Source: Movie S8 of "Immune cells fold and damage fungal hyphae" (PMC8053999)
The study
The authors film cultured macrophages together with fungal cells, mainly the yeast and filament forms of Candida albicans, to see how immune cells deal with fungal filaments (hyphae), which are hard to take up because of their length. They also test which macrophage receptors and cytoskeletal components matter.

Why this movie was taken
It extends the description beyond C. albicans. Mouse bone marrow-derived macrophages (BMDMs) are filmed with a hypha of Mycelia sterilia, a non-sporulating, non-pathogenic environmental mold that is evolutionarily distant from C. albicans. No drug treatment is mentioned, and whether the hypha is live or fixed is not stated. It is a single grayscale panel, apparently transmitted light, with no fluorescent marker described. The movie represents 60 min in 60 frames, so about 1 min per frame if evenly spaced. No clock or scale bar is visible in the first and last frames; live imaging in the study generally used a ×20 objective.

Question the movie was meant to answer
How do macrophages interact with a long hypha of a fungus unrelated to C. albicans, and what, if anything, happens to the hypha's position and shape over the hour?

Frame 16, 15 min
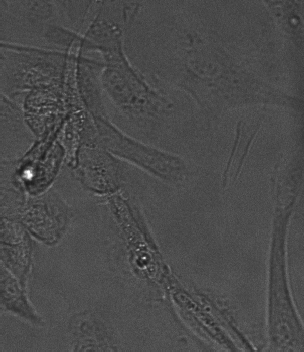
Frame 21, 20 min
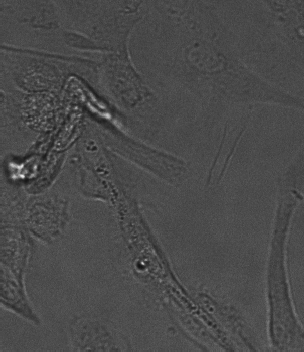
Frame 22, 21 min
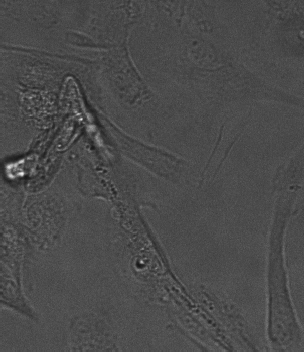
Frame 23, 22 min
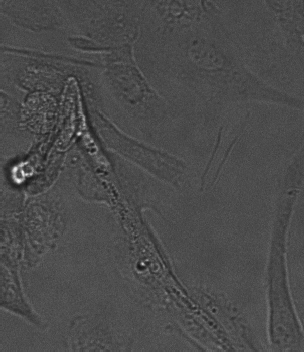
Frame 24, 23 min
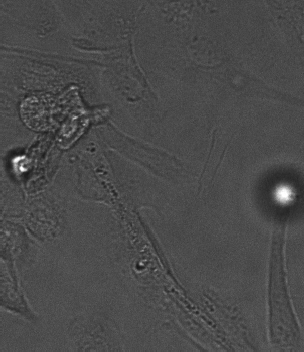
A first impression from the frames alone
A long mold hypha bends at one fixed hinge in minutes, at the edge of the macrophage's grip. Seen: the thin arm leans at 16-17 min, bows at 18 min, is sharply folded by 20 min, and closes further at 21 and 22 min while the hinge and held stem stay almost in place. Granular cytoplasm fills the crook and meets the outer limb at bright points. Established: fungal walls resist bending, and macrophages can generate actomyosin force. Inference: the cuff acts as a fulcrum while a cytoplasmic bridge between the limbs shortens. The localised hinge suggests a weak site (septum, thin wall, earlier damage) or a grip edge that concentrates stress. This is the behaviour the film was made to test, now in an unrelated mold, so the open part is why it bends here.

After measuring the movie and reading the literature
A macrophage folds a mold hypha in minutes
A macrophage holding one part of a long mold filament swings the free part shut like a penknife in about three to four minutes and then swallows it, as the authors report; why it bends at that particular point cannot be told from this film.

A macrophage in this film folds a mold hypha: one event in one M. sterilia movie. What cannot be tested comes first. There is no wall, septum or actin label, no z-stack, and no cell-free or inhibitor movie, so the cause of the hinge's position is open. And when I tested the proposed cause in the other movies, it mostly failed.

What is seen: the thin arm carries a gentle bend of about 20-25° for several minutes. Between frames 19 and 22 the angle between stem and free limb closes from about 143° to 32°; automatic segmentation gives about 120° of rotation over the same frames, though it misses frame 21. Background drift is at most 1.3 px per axis. Cell material fills the crook, and the arm is inside a rounded cell by frames 25-26.

The first reader's account needs correcting. The lean is old. The bend moves about 26 px between frames 17 and 20, while the gripping cell's lower end retracts, and only then stays put. The free limb is tilted at frames 18-20 (projected length 52 to 94 px), which distorts intermediate angles but cannot produce the final V. The cuff edge could not be placed.

Other movies: folding occurs in 4 of 4 (S1, S6, S7, S9), including fixed filaments, so fungal growth is not the driver. In S6 the hinge is at the cell edge and the angles run 147, 141, 111, 55, 25, 13° over frames 18-23, similar to S8. But the edge is the hinge site in only 1 of 4. In S7 the cell first sheathes a long stretch, and two sharp corners then appear within it at apparent segment boundaries, in about three frames. In S1 and S9 the bend lies inside the cell and takes roughly half an hour. Speed therefore varies too: the S6 match may be chance.

So the interpretation is partly supported. The cell does the work (0.95). Actomyosin force is inferred here from the paper's Candida inhibitor counts. A weak site (0.5) now looks more likely than the grip edge (0.3) as the reason for the hinge, and both may act. The cytoplasmic bridge is untested.

The source paper reports this event (text and Movie S8 legend), shows the same in Candida (Fig. 1B) and already names septal weak points. Macrophages also bend nanowires during uptake. What is left is a description of one event's timing: a confirmed, already reported finding.

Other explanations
Weak site (septum, thin wall, earlier bend) sets the hinge. For: S7 forms two sharp corners at what look like segment boundaries, within a stretch already sheathed by the cell (frames 94-100); the S8 arm has an old bend of about 20-25° near the later hinge; the paper says C. albicans folds lie often at septal junctions. Against: no septum resolved in S8; the bend point shifts about 26 px, so identity of the old bend and the hinge is not proven; S6 folds at the cell edge from a nearly straight filament. 0.5, possibly together with the grip edge.

Grip edge concentrates stress. For: S6. Against: S1, S7, S9, and the unplaced cuff edge in S8. 0.3.

Only tilt or rotation of a straight or pre-bent hypha. For: projected limb length changes 52 to 94 px. Against: a straight rod always projects straight, and a rigid 155° rod with its long limb near the image plane cannot project to 34° (frame 23, limb longest and near focus). 0.03 as the whole story; likely as distortion of intermediate angles.

Fungal growth or turgor loss alone. Against: speed, and fixed filaments fold. 0.02. A soft or emptied hypha making it easier is not excluded.

The thin arm is a cell process, not a hypha. For: it packs into a rounded cell about 45 px wide within 2-3 frames. Against: uniform refractile tube in frames 1-6 and the legend. 0.05.

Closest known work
Nearest: PMC8053999 (opened, the source): same phenomenon and same movie, with actomyosin and septal weak points already proposed. Left as new: only the measured closure time course, the shift of the bend before it settles, and the count of hinge positions across its movies.
PMC12998087 (opened at passages): rat alveolar macrophages bend a very long silver nanowire during uptake, a pseudopod extending along the fibre and arcing it over minutes; arc or spiral, not a sharp hinge.
PMC5897098 (opened at passages): actin cuff around partly engulfed C. albicans hyphae, stable for at least 90 min without contracting; a similar grip, no folding in the passages read.
PMC10581180 (opened at passages): Cx43 and actin rings promote C. albicans hyphal folding; no mold in the passages read.
PMC3694848 (not opened, abstract only): BTK and Vav1 at cuffs around hyphae.
Searches for M. sterilia and for fold site at the cup edge found nothing closer.

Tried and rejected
Drift, splicing and repeated frames: excluded for frames 17-23. Angular-energy tracking: usable only in frames 18-21. Automatic limb segmentation: agrees in S6 (31, 24, -7, -56, -81° from vertical in frames 18-22, i.e. 112° against 122° by hand) and in S8 frames 19, 20, 22, fails in S8 frame 21 and before frame 18. Granularity profile for the cuff edge: inconclusive. 'Grip edge is the general fulcrum': rejected, 1 of 4. 'Common closure rate': rejected; S6 and S7 fast, S1 (about frames 48-58 at about 2.8 min each) and S9 (about frames 116-144 at about 1.1 min each) slow. Pure tilt: rejected on geometry. The thick arm in the same film bends slowly, 162±4° (frame 9) to 126±5° (frame 60), so not every bend in this film is fast; cause unresolved.

